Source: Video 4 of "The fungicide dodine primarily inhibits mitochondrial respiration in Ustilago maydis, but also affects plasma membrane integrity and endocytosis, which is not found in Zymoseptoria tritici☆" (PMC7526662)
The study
The authors use live-cell imaging to ask how dodine, an amphipathic cationic fungicide, acts on cells of two crop pathogens, the corn smut fungus Ustilago maydis and the wheat pathogen Zymoseptoria tritici, including at the plasma membrane.

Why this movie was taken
It is part of the tests on early endocytosis. It shows U. maydis cells expressing fluorescent Lifeact (strain AB33GLifeact), which binds polymerised actin (F-actin) and labels actin cables and the peripheral actin patches that form at sites of endocytosis. Upper panel: cells given the solvent methanol (Control). Lower panel: cells given 20 µg/ml dodine. Treatment was for 30 min before imaging on agar cushions. Greyscale fluorescence, 488 nm laser, 150 ms exposures; the printed clock (top right, seconds and milliseconds) runs from 0 to 36.645 s, about 0.15 s per frame. Scale bar 5 µm.

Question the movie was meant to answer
How do actin patches behave over time in solvent-treated and dodine-treated cells, and does their behaviour differ?

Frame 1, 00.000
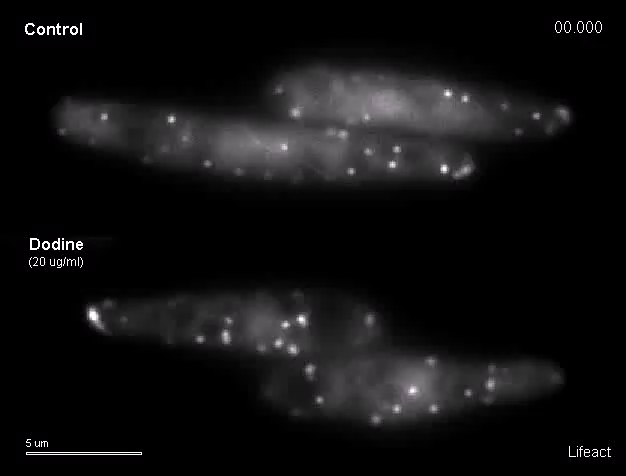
These are yeast-like cells of *Ustilago maydis*, cigar-shaped and growing mainly from their poles. Each pushes its plasma membrane outward against the wall by turgor, so internalising membrane takes force. In yeasts, an endocytic coat recruits the Arp2/3 complex, which builds a small branched actin network. The network drives the membrane inward, helps pinch off a vesicle, then disassembles, typically within 10-20 s. A healthy patch should therefore appear, brighten, move inward and vanish. The experiment asks whether dodine, a cationic amphipath likely to insert into the membrane, disturbs that cycle.

After 30 min of treatment, both pairs of cells still hold polymerised actin. Lifeact marks discrete patches scattered along the control cells, with a small cluster at one pole of each, probably where growth and membrane recycling are concentrated. The haze between patches is probably unbound Lifeact, Lifeact on monomeric actin, and out-of-focus signal. The dodine-treated cells also carry patches, some grouped mid-cell, and one has a strong accumulation at its pole. The dim rounded zones near their adjoining ends may be vacuoles.

Dodine has thus not abolished patch assembly. A single frame cannot separate patches that are turning over from patches that have stalled; that needs their lifetimes and movements.

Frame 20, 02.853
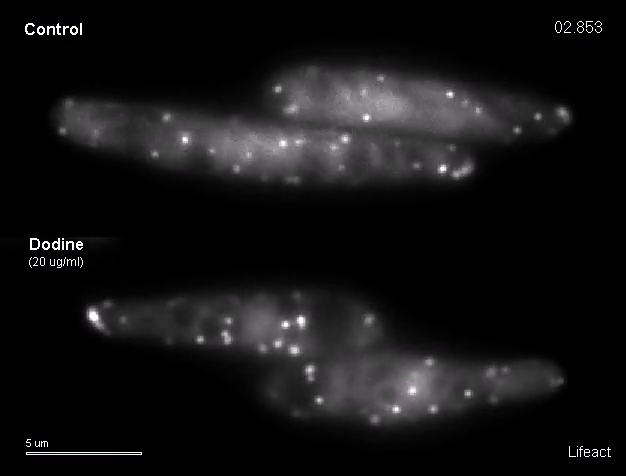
The control cells are turning over their endocytic actin, while most patches in the dodine-treated cells hold still. Within 3 s, several patches in the lower control cell fade as their F-actin disassembles or they leave focus, and others brighten elsewhere along the same cell. One patch leaves the cell margin and moves roughly half a micrometre inward in the second half of the interval, as expected of a vesicle being internalised. The polar clusters persist, perhaps because sites there are replaced continually.

In dodine, the mid-cell patches, the polar accumulation and most patches in the lower cell keep their position. The exception is a bright patch toward the tapered end of the lower cell: it travels about half a micrometre from mid-width toward one margin within 2 s, and loses about half its F-actin signal on the way. Such mobility would fit a vesicle that has already left the membrane, possibly one that was internalised before this recording. Later steps are therefore not wholly blocked in this cell, although most sites seem slowed, possibly through altered membrane properties or ATP shortage. Three seconds is shorter than a typical patch lifetime in yeasts, so persistence must be tested over longer.

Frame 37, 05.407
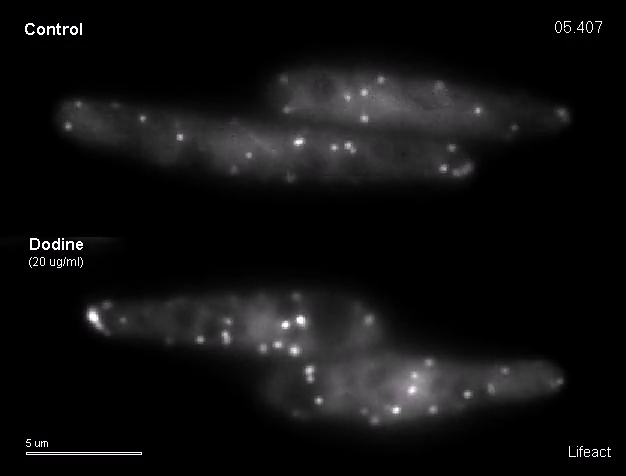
The control cells keep making, moving and dismantling actin patches, while dodine-treated cells mostly hold the patches they had. In the middle of the lower control cell, one patch travels about 0.7 µm along the cell within roughly 1.5 s and meets a neighbour, leaving a single bright spot. That looks like directed movement of a patch, perhaps still attached to a vesicle. In budding yeast, endocytic vesicles move along actin cables toward early endosomes [PMC4775215], and a faint streak nearby may be such a cable. In the upper control cell, a new patch brightens mid-cell, and another shifts toward the margin as it dims. The control haze also drops in abrupt steps that patches and both cells share, so this is a brightness change of the panel rather than a loss of actin.

With dodine, the mid-cell patches and polar accumulation have now stayed put for over 5 s. A patch still assembles in the lower cell, beside a stationary bright one, so nucleation continues. Near that cell's tapered end, a patch leaves the margin, brightens and advances about half a micrometre inward from about 4 s, as expected of internalisation. Dodine therefore slows the later steps at most sites without abolishing them.

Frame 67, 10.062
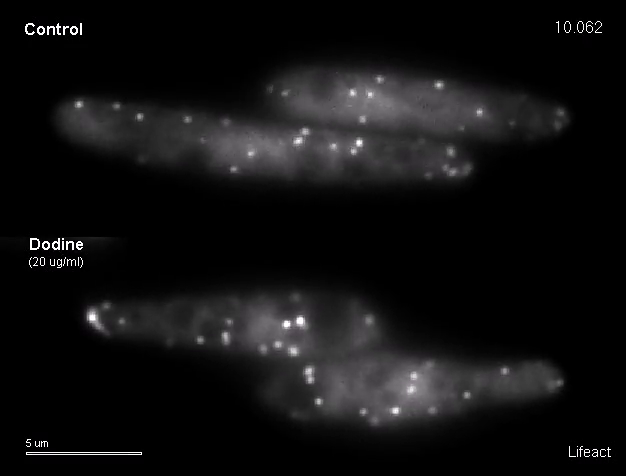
The control cells continue to assemble endocytic actin and dismantle it within a few seconds. In the lower cell, a bright patch loses its F-actin over about 3 s, while new patches form nearby along the upper margin. At the inner pole of the upper cell, a marginal patch dims, then appears to move about 0.7 µm inward over roughly 2 s, consistent with a vesicle leaving the membrane. The oblique streak in the lower cell persists for several seconds, strengthening its reading as an actin cable. One bright control patch also stays put, so persistence alone does not mark a stalled site.

The dodine-treated upper cell keeps nearly every patch in place, and its mid-cell pair has now lasted 10 s with little change. This strengthens the case for slowed maturation, though 10 s still falls within normal yeast lifetimes. The lower cell is less arrested. The patch that had left the margin near its tapered end drifts another 0.3 µm or so and vanishes by about 9 s, so one site there has gone from margin to interior to disassembly. A patch on the cell's upper margin fades in place, and three others gain F-actin. Inhibition is therefore partial and uneven, even within one cell.

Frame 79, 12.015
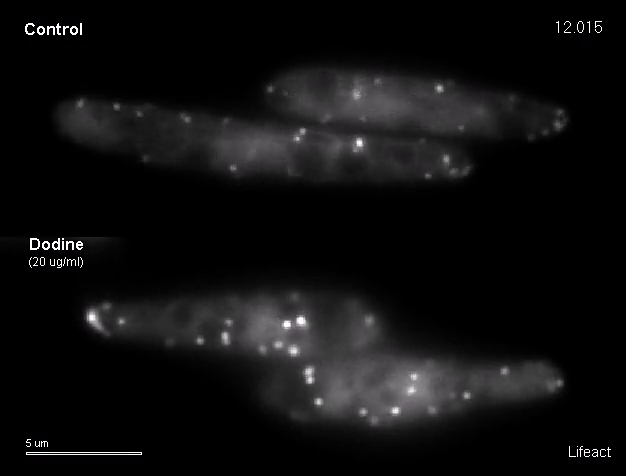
Much of the abrupt patch loss in the control cells this time probably comes from a shift of the focal plane, rather than from actin disassembly. Within about 0.3 s, several patches in the middle of both cells blur or vanish together, while those along the margins stay sharp. Independent endocytic sites should not finish in such synchrony. Dark rounded compartments, probably vacuoles, then become clearer in the lower cell, as if focus had settled nearer the cell's mid-plane, and a thin line near its upper margin may be an actin cable. The slower changes are better evidence of turnover: at the inner pole of the upper cell, one marginal patch brightens as its neighbour fades. Earlier fast disappearances in the controls should be read with this in mind, although inward movements are less easily explained by focus.

The dodine-treated cells keep nearly every bright patch in place, including the mid-cell pair and the polar accumulation, now for 12 s. In the lower cell, a faint spot beside a stable patch gains F-actin, while the patch on the upper margin that was already fading is nearly gone. Assembly and slow disassembly thus continue at a few sites, while most are held.

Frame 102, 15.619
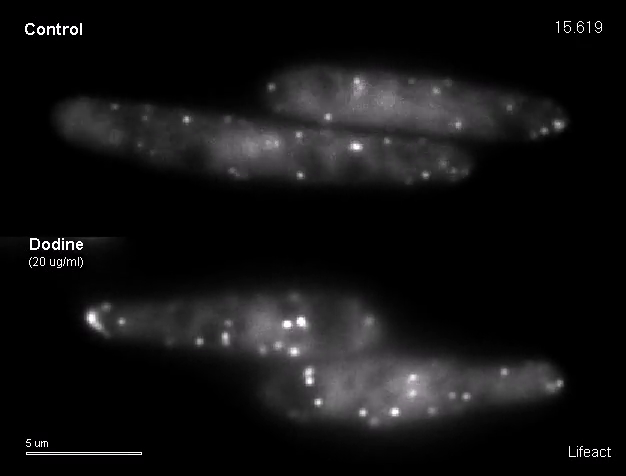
The control cells are running endocytic sites out of step with one another, as expected when each has its own assembly clock. In mid upper cell, one patch fades while another about 0.6 µm away, toward the margin, brightens; both are visible together for a while, so this is probably turnover rather than one patch moving. A marginal patch facing the lower cell builds from faint to bright within about 2 s, and another grows on the far margin of the lower cell as one of a close pair fades. Neighbouring patches stay sharp, so focus alone is an unlikely cause. Two interior spots appearing in the lower cell at the end are less certain, because the haze there brightens too.

In dodine, the mid-cell pair and polar accumulation have lasted over 15 s, towards the upper end of yeast patch lifetimes, making stalled maturation more likely. The lower cell still builds a patch beside a stationary one, so assembly is not blocked.

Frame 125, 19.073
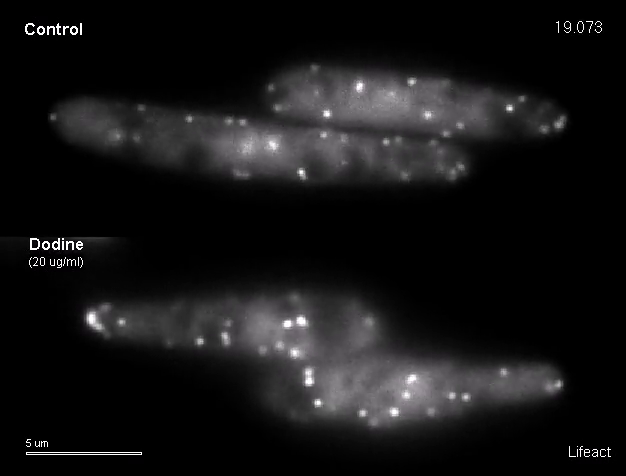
The control cells complete and renew endocytic sites within this interval. A bright patch in the lower cell holds until about 17.9 s, then loses most of its F-actin in roughly 1.2 s while drifting about half a micrometre, as if the network came apart on a moving vesicle, though a shift in depth could add to the dimming. One uncertain interior spot from the last note becomes a compact patch lasting over 2 s, so it probably was real assembly. Elsewhere, a new patch forms at the lower cell's outer pole. In the upper cell, a faint marginal patch brightens and another builds in the interior as its neighbour fades.

In dodine, the mid-cell pair and polar accumulation persist at 19 s, making a lasting stall more convincing. One patch in the lower cell shifts only about 0.25 µm, and its neighbour brightens slightly. Actin there can still rearrange, but I see no patch complete a cycle of internalisation and disassembly.

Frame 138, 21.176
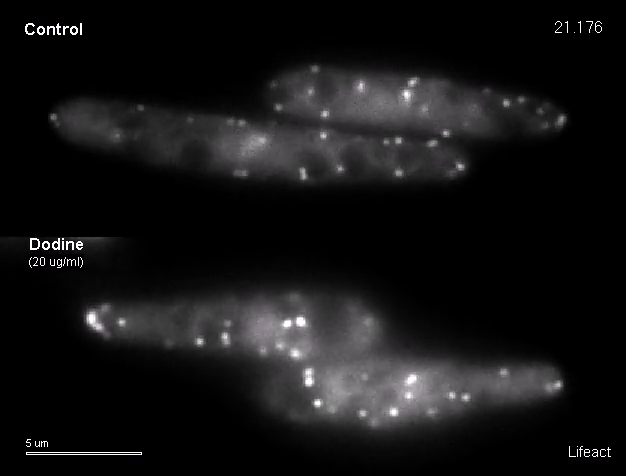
The control cells finish some endocytic sites and start others within 2 s. In the upper cell, an interior patch stays bright until about 20.1 s, then loses most of its F-actin within roughly 0.5 s, leaving a faint spot about 0.3 µm away. Over the same period another patch assembles beside a marginal one, rising from faint specks to among the brightest in that cell. So fast a rise suggests branched actin nucleation, though a patch entering focus could contribute. In mid lower cell, the bright patch dissolves into haze by about 20.1 s and a weaker spot appears nearby. A faint interior spot brightens while shifting about 0.3 µm toward the margin, so not every moving patch follows a simple inward path.

In dodine, the mid-cell pair and polar accumulation have lasted 21 s, just past the usual yeast lifetime, and their true age is unknown but greater. In the lower cell, two faint new patches begin to build, one near the dark, probably vacuolar end and one in the interior, so assembly continues at slow pace. With neighbouring controls cycling in seconds, a long delay after assembly fits better at most sites than normal turnover.

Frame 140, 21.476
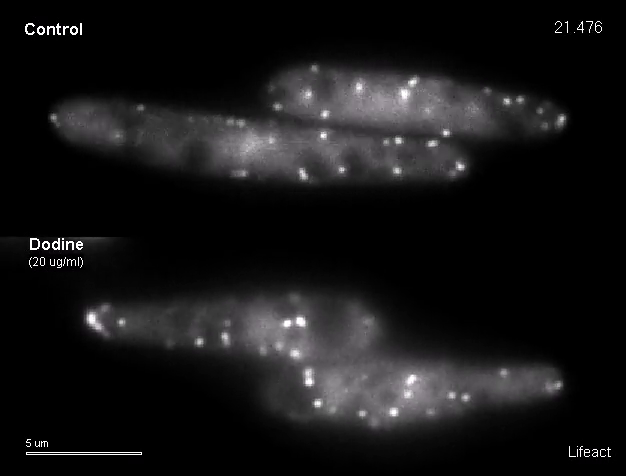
A control cell appears to be moving one F-actin spot rapidly along its length, while dodine-treated sites stay fixed. In mid lower control cell, a spot at the edge of the bright haze advances about 0.4 µm in two similar steps within 0.3 s, dimming as it separates. Its neighbours barely move, so stage drift is unlikely. At over 1 µm/s, this is faster than the inward movements described earlier and too fast for an actin network merely growing at the membrane. It is probably a vesicle with residual actin carried by a motor, though three frames cannot show whether it follows an actin cable or a microtubule. Near the inner pole of the upper control cell, an interior patch brightens more than its surroundings, probably as F-actin accumulates or the patch enters focus.

The dodine-treated cells show no clear turnover or transport; their mid-cell pair and polar accumulation are unchanged. This interval is too short to add much evidence for the stall.

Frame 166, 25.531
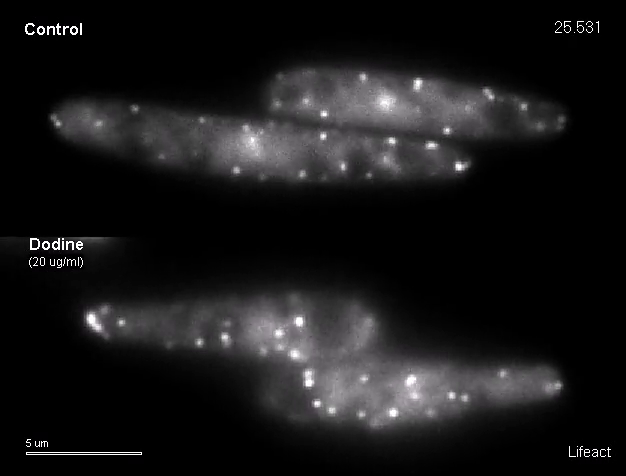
The control cells finish several endocytic sites within seconds, and one long-lived dodine-treated site begins to move. In the upper control cell, a bright interior patch vanishes within 0.6 s, and a broad spot then builds nearly 1 µm away and persists. This could be a relocated vesicle, but its blur suggests actin out of focus. Another interior patch fades before a new one assembles at the margin about half a micrometre away. In the lower control cell, a patch near the inner end loses its F-actin over about 2 s.

With dodine, one member of the mid-cell pair leaves its place at about 23 s, after at least that long in position, and wanders about half a micrometre away from its partner while dimming slightly. It stays visible throughout, so this is real displacement rather than loss beside a separate patch. In *Aspergillus nidulans*, Lifeact-marked patches are static for about two thirds of a roughly 13 s life, then make short movements and disappear [PMC12422587]. This site may be entering that motile phase very late. The partner and polar accumulation persist beyond 25 s, and both faint new patches in the lower cell keep gaining F-actin. Maturation is probably greatly delayed at many sites, with occasional release.

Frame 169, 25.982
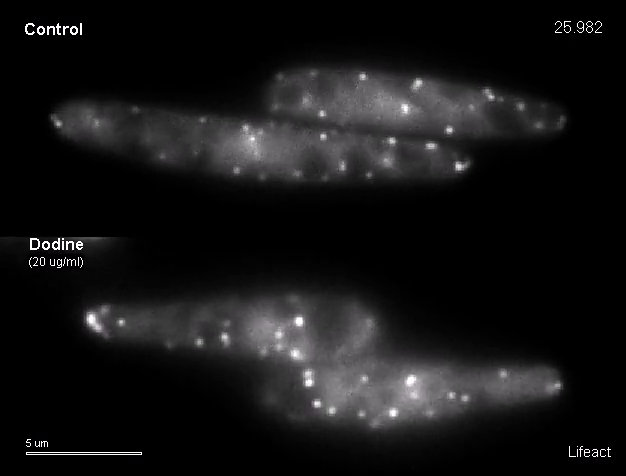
A control cell appears to move F-actin along its length at motor-like speed, while dodine-treated sites stay fixed. In the upper control cell, the broad interior spot from the last note advances about 0.9 µm toward the outer pole, most of it in the first 0.3 s (above 2 µm/s), then slows and sharpens. Patch actin is probably riding on a vesicle that rises into focus, which strengthens the relocated-vesicle reading. In *U. maydis*, kinesin-3 and dynein carry early endosomes along microtubules [PMC4148197], and myosin on actin cables is also possible, but the frames identify neither track nor motor.

The focal plane also shifts, as dark, probably vacuolar zones become clearer in both control cells. That could explain the sharpening and some fading near the inner pole, but not the long displacement, since neighbours move 0.2 µm or less.

In dodine, the polar accumulation and mid-cell partner persist, and the displaced spot drifts no further. Such brief stillness adds little to the case for delayed maturation.

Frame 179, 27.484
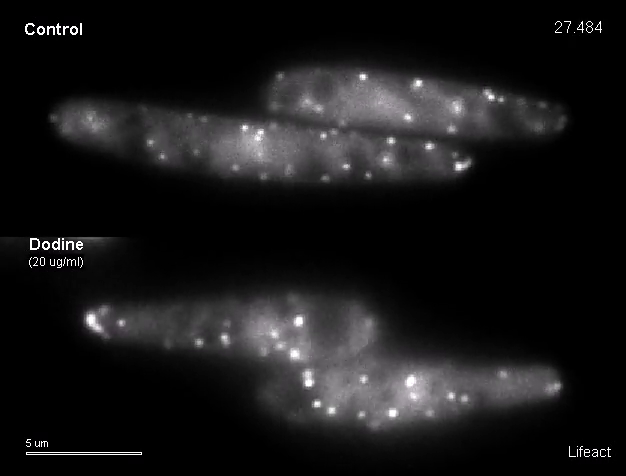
The control cells finish some endocytic sites while starting others, and the fast-moving F-actin spot has nearly stopped. That spot, in the upper cell, creeps only about 0.4 µm in 1.5 s and dims slightly late on, as if the vesicle carrying it had left its motor or track. Near the inner pole, the marginal patch facing the lower cell dims while shifting about 0.25 µm inward, consistent with internalisation. Toward the outer half, an interior patch builds steadily from about 26.7 s.

In the lower control cell, the outer-pole patch loses most of its signal. Meanwhile a patch assembles along the outer half, another appears beside the margin facing its neighbour, and a compact pair sharpens in the mid-cell haze. Some of this may be focus, but gains and losses are scattered rather than synchronous.

With dodine, the polar accumulation, the remaining mid-cell partner and nearly every lower-cell patch persist past 27 s. The pair member that had left its place wanders to and fro by about 0.3 µm, its brightness rising and falling, as a freed vesicle moving in and out of focus might. Its restlessness among fixed neighbours supports release at this one site and delay at the rest.

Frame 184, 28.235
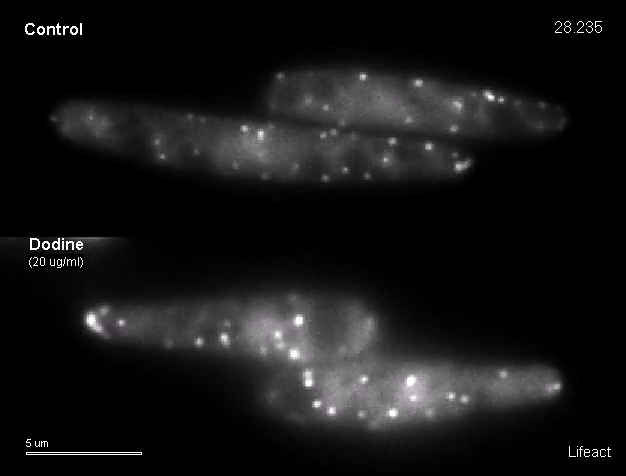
The control cells are dismantling some F-actin patches and moving others within less than a second. In the upper cell, the spot that made the fast run earlier stays bright until about 27.8 s. Its F-actin signal then roughly halves within 0.3 s, leaving a fainter spot about 0.2 µm closer to the margin facing the lower cell. Nearby marginal patches stay sharp, so this is probably local disassembly, or the spot sinking out of focus. Near the inner pole, another spot slides about 0.4 µm away from its dimming neighbour in the first 0.3 s and then holds, a brief run that suggests a vesicle pulled free or a short motor-driven step. In the lower cell, a weak patch drifts about 0.3 µm along the cell while fading. Overall control signal also falls at the end, so late, shared dimming says little about turnover.

The dodine-treated cells keep the polar accumulation, the mid-cell partner and almost all lower-cell patches. The displaced pair member in the upper cell brightens and shifts slightly, so actin there is not frozen, but no site visibly completes a cycle.

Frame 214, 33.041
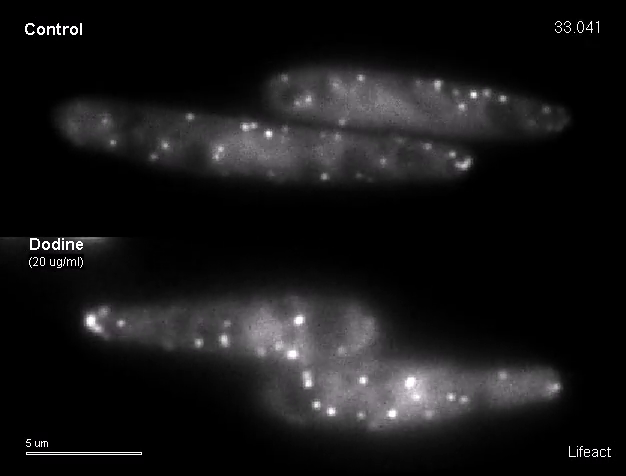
The control cells replace a large part of their endocytic actin within 5 s. In the upper cell, two spots on the side facing the lower cell lose their F-actin by about 30.6 s; the one at the margin first moves about 0.4 µm inward, as expected of internalisation. On the opposite margin, a patch fades as another assembles roughly 0.8 µm away; both are visible together for a time, so this is a new site. The lower cell dismantles several patches in its inner half while building others in its outer half and beside the inner polar cluster. Its bright mid-cell patch creeps steadily about 0.35 µm along the cell, far slower than the motor-like runs, so it may still be membrane-attached or drifting with the cortex.

The dodine-treated cells keep the polar accumulation, the bright mid-cell patches and almost every lower-cell site past 33 s. The displaced pair member in the upper cell keeps shuttling over about 0.3 µm, then fades into haze by about 31 s, some 8 s after leaving its place. A site held for over 20 s has thus gone on to movement and loss, through disassembly or lost focus. A weak patch appears near that cell's inner end. Turnover continues at a few sites, while most remain delayed well beyond nearby controls.

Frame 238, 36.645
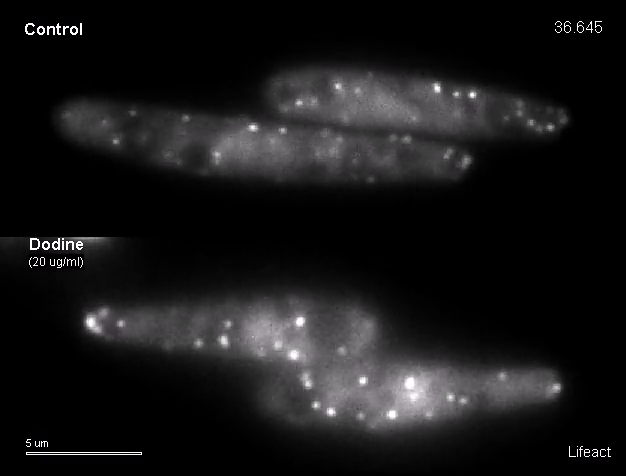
The control cells finish the movie still cycling their endocytic actin and moving it. In the lower cell, a bright patch in the outer half travels nearly 1 µm along the cell in under 3 s, dims and is gone by about 36 s. A bright mid-cell patch, probably the one that crept along the cell earlier, moves about 0.3 µm inward while losing its F-actin over roughly 2.5 s, as expected of internalisation followed by disassembly. A patch on the opposite margin disappears within about 1 s, while another beside the facing margin builds up. In the upper cell, a marginal patch stays put until about 34 s, then runs about 0.75 µm toward the outer pole, dimming, while a nearby one fades in place and several assemble at that pole. A dark, probably vacuolar zone also sharpens in the lower cell, so a change in depth may contribute to some losses there.

In dodine, the polar accumulation, bright mid-cell patches and nearly all lower-cell sites outlast the 36.6 s recording. One member of a close lower-cell pair dims, and two weak upper-cell spots brighten. Overall, dodine seems to spare patch assembly but greatly delay internalisation and disassembly. Altered membrane properties could explain this, as could ATP shortage: dodine strongly inhibits ATP synthesis in these fungi [PMC7105494]. Lifeact alone cannot tell them apart.

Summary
Fungal endocytic sites build a branched actin network that pulls membrane inward against turgor, then dismantle it: Lifeact-marked patches last about 13 s in *Aspergillus nidulans*, static at first and briefly motile at the end [PMC12422587], and actin patches last about 20 s in fission yeast [PMC6977972]. The control *U. maydis* cells ran this cycle asynchronously. Patches assembled, faded within seconds and often moved (2.9, 10, 36 s). Of 28 patches tracked from the start, 9 remained after 10 s and none to the end. Polar clusters persisted as regions while their individual patches changed. Some losses near 12 s, and perhaps others, came from focus shifts. A few F-actin spots ran along the cell at motor-like speed (21.5, 26 s).

The dodine-treated cells, already exposed for 30 min, kept most patches in place: of 26 tracked from the start, 24 remained after 10 s and 20 to the end. Their actin was not frozen. New patches formed in the lower cell. Near its tapered end, one patch moved and dimmed within 3 s, and another left the margin, moved inward and vanished by about 9 s. In the upper cell, a patch held for 23 s then left its place, wandered and was gone by 31 s. Assembly therefore continued, while later steps were greatly delayed at most sites.

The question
Patch behaviour differs clearly in these cells. Control patches turn over within seconds and typically shift by about 0.4 µm within some 3 s of their life, while most dodine-treated patches stay put, typically shifting less than 0.1 µm. Comparing 0, 12, 21, 27 and 36.6 s shows this best, because control patterns are rearranged whereas many dodine-treated sites can be matched throughout. The few dodine-treated patches that do move and vanish show a strong delay rather than a complete block.

The movie answers the behavioural question clearly for these cells, but only partly for the population and mechanism. It shows two cells per treatment in one focal plane, and many dodine-treated patches outlast the recording, so their lifetimes are only minimum values. Panel brightness changes during the movie, so patch brightness cannot be compared over long times. Lifeact does not report membrane uptake, so delayed internalisation is inferred. Dodine strongly inhibits ATP synthesis in these fungi and infolds the *Zymoseptoria* plasma membrane [PMC7105494]; either effect could slow the cycle.

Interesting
1. Dodine-treated sites that form during the recording also persist. In the lower cell, two appear at about 3 s, one at about 12 s and two at about 20 s; all remain at 36.6 s, so they last 16 s to over 30 s. New sites seem to enter the same delay (moderate to high confidence). Impairing fimbrin in *A. nidulans* likewise gives static patches with doubled lifetime [PMC12422587]. Two-colour imaging of coat protein and fimbrin, with minutes-long tracking and FRAP, would separate a stable network from one that keeps exchanging actin.

2. The polar accumulation is a crescent along the wall from the start. As its signal falls relative to the haze, it resolves into what look like two or three close spots, still in place at the end. It could be several delayed sites crowded where membrane recycling is high, or a growth-related actin structure (low confidence). Super-resolution imaging with endocytic and exocytic markers, before and after dodine, would tell them apart.

3. Control F-actin spots make fast runs, one exceeding 2 µm/s at 25.5-26 s, with none clear in dodine. Vesicles may keep residual actin while motors carry them (moderate for transport, low for a dodine effect). Co-imaging Rab5a endosomes, with benomyl or latrunculin and an ATP sensor, would identify the track and test energy supply.

